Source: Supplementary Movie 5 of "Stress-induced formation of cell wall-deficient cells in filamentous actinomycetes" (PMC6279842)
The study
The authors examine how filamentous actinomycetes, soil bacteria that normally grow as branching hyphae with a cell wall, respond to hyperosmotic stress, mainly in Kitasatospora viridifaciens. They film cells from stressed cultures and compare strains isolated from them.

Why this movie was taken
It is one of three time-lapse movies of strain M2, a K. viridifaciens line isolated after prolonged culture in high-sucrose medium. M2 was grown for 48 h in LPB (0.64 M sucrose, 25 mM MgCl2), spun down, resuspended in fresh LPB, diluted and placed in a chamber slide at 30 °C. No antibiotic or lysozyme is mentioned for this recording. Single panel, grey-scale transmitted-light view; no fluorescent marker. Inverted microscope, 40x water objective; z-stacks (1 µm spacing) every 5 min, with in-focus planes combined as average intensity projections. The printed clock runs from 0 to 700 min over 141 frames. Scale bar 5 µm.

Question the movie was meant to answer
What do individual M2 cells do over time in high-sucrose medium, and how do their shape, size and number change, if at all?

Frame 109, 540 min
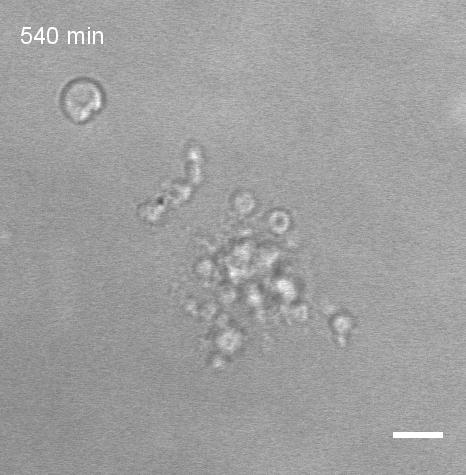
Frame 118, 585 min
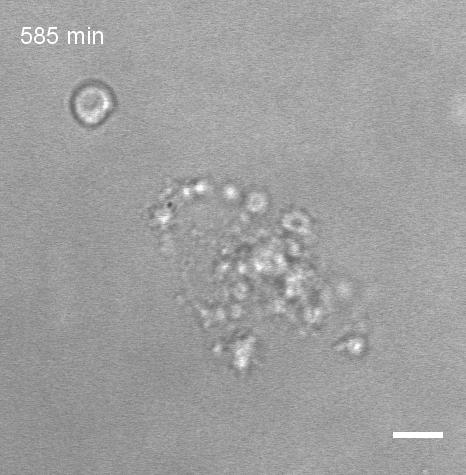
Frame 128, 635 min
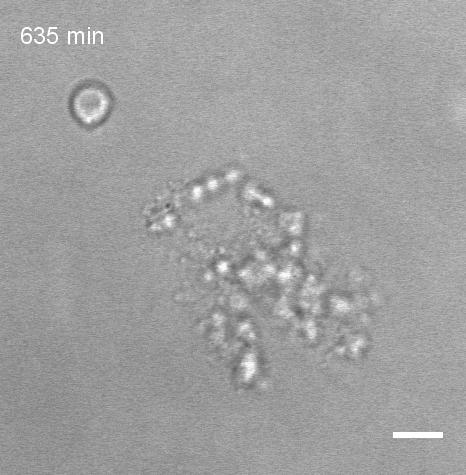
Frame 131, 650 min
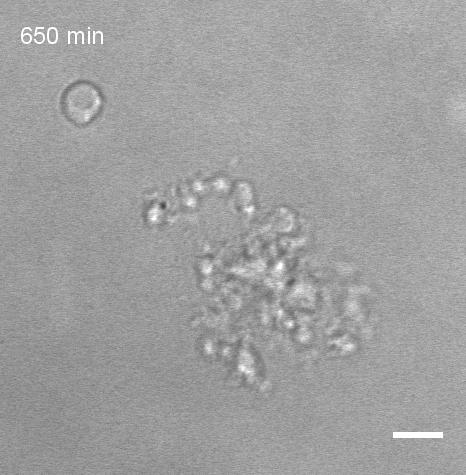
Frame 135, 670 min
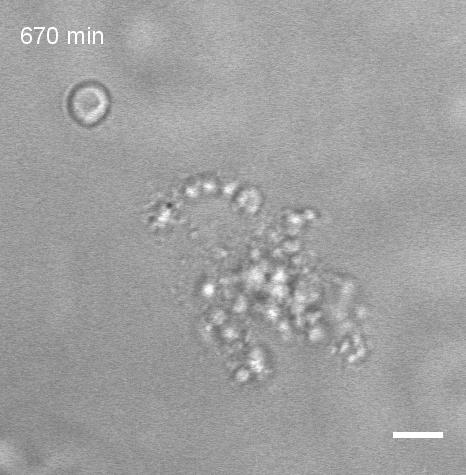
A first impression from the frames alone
Loss of an internal lumen may come before deformation and break-up, as if opening a vesicle supplies surface membrane. Seen: the body beside the core goes from a ring (460-475 min) to a C shape (480-485 min), and is not followable as a hollow sphere afterwards. The edge sphere keeps a dark centre from about 505 min, shows a crescent at 600-605 min, is evenly bright by 610 min, angular at 635 min, and breaks into lobes at 655-670 min. The founder also had an off-centre dark spot at 0-5 min and was misshapen by 15 min. Established: L-forms of this species can form internal vesicles by inward folding of the membrane, and surplus surface area favours shape instability. Inference: if the lumen opens outward, its membrane joins the cell surface while enclosed volume falls, which would raise surface-to-volume in one step and prime scission. Internal vesicles would then be a membrane store, not only a by-product. The sister sphere deformed without a visible lumen, so this cannot be the only route.

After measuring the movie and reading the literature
One hollow wall-less cell fills, later breaks up
In a wall-less strain of a soil bacterium, one of four hollow cells examined lost its cavity through a crescent stage and broke up 45-60 minutes later, but another opened without breaking up and a neighbour with no cavity changed shape sooner, so the cavity is not shown to feed the break-up.

Limits first: no marker shows whether a cavity connects to the outside, no matched set of cells exists, and the one geometric test that could be run came out against the proposed mechanism. Of four hollow bodies, one was followed from lumen loss to break-up.

That one is real. A sphere at the colony's edge has a dark centre in every frame from 515 to 605 min, 28 to 68 grey levels below its own rim, while a cavity-free neighbour of similar size in the same frames stays within 15. It is a crescent at 600 and 605 min, evenly bright at 610-630, squarish at 635, and elongated then branched from 655 to 695. The sequence is not spotless: the centre dims slightly again at 635-650 min, and the outline was as uneven at 585 min, cavity present, as at 635.

The others are weaker or contrary. The body beside the core is a C at 480 min, a ring again at 485, then lost. The founder's dark spot precedes its misshapen state at 15 min, but it rounds up and shows a dark spot again at 40 and 65 min. In Movie 6 a hollow cell keeps and enlarges its cavity for over three hours, then becomes a cup with grey material in its mouth; it does not break up before the film ends. Movie 7's cell deforms and forms tubes with no clear cavity.

The causal idea fares poorly. Merging the edge cell's cavity membrane would add about 15% surface and remove about 6% volume, enough to make it visibly non-spherical at once. Its aspect ratio is 1.05-1.18 at 615-630 min. A flat shape seen face-on, swelling or fine folds could hide the excess. The cavity-free sister becomes oval at 620-625 and dumbbell-shaped at 630-635 min, before the edge cell's change.

Alternatives are documented. In this species' L-forms, internal vesicles hold outside medium and vanish within 15 min, read as rupture into the cytoplasm. Listeria L-forms release inner progeny by bursting. Inpocketings that return area to the surface are known in lipid vesicles. The source paper names vesiculation and draws crescents, but I found no account of lumen loss before deformation.

Verdict: outward opening is suggested in two cells and about even odds in the edge cell. A membrane supply for division is untested, and in one-step form disfavoured. Membrane dye, cytoplasmic GFP and external dextran, imaged fast in 3D, would decide.

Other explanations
For the edge cell:
1. Opening supplies membrane and primes scission (first reader; a subset of outward opening). Size is adequate: merging the lumen membrane adds about 15% area and removes about 6% volume, reduced volume about 0.76, or 0.85 for the smallest lumen estimate; two equal spheres need 0.71 (geometry). But a prolate cell at 0.85 would have aspect ratio about 2.4; measured 1.05-1.18 at 615-630 min. Flat shape seen face-on, swelling or unresolved folds could hide it. About 0.12.
2. Vesicle disrupts inward into the cytoplasm. Documented in this species within one 15-min interval. Explains even filling without shape jump; not readily the crescent. About 0.2.
3. Vesicle or its contents expelled, carrying membrane away. Grey material in the Movie 6 mouth fits; nothing resolved leaves the edge cell. About 0.12.
4. Tumbling, or a lumen out of plane or shrunken. Gap direction changes 600-605; dimmer centres at 635-650 and the core body's C-to-ring return fit. Four frames at 610-625 with an even centre, at varied focus, argue against. About 0.15.
5. Pure focus artefact: about 0.03 for the edge cell given the sister; not excluded for founder or core body.

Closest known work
Nearest: PMC9500057 (passages opened): L-forms of the same species. Internal vesicles form by inward folding, hold external medium, can protrude, and vanish within 15 min, read as disruption into the cytoplasm. Same: vesicle loss within one short interval. Left as new: a crescent or cup stage in 2 cells, and its timing relative to break-up in 1.
PMC10859933 (passages opened): protein-free giant vesicles; some inward buds give area back to the surface on swelling, others detach; internal buds may leave through pores or burst. The membrane-store idea already exists, but in lipid vesicles and for swelling, not division.
PMC5123018 and PMC3368840 (passages opened): Listeria L-forms; vesicles with extracellular fluid from invagination; inner progeny freed when the mother bursts.
PMC10963365 (passages opened): Gram-positive protoplasts; hollow internal vesicles, shapes explained by reduced volume, daughters released by rupture.
PMC9961397 (passages opened): simulated growing vesicles with topology change.
Not opened, abstracts or titles only: PMC4244569, PMC7434903, PMC7264237.

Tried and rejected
Symmetry-seeking centre refinement drifted on some frames; contours at frames 123 and 132 follow the bright core and were not used; several sister contours after 625 min are unstable, so its deformation is read from the pictures. The outer-area test is too weak to decide. Movie 6 lumen radii jump between focus states, so only the overall growth is used. High-gain sheets saturate; readings were redone with fixed limits. The upper-left non-dividing cell has a flattened or notched lower edge from about 435-440 min yet stays whole to 690 min; its ring depends on focus, so it is not counted as a lumen cell.

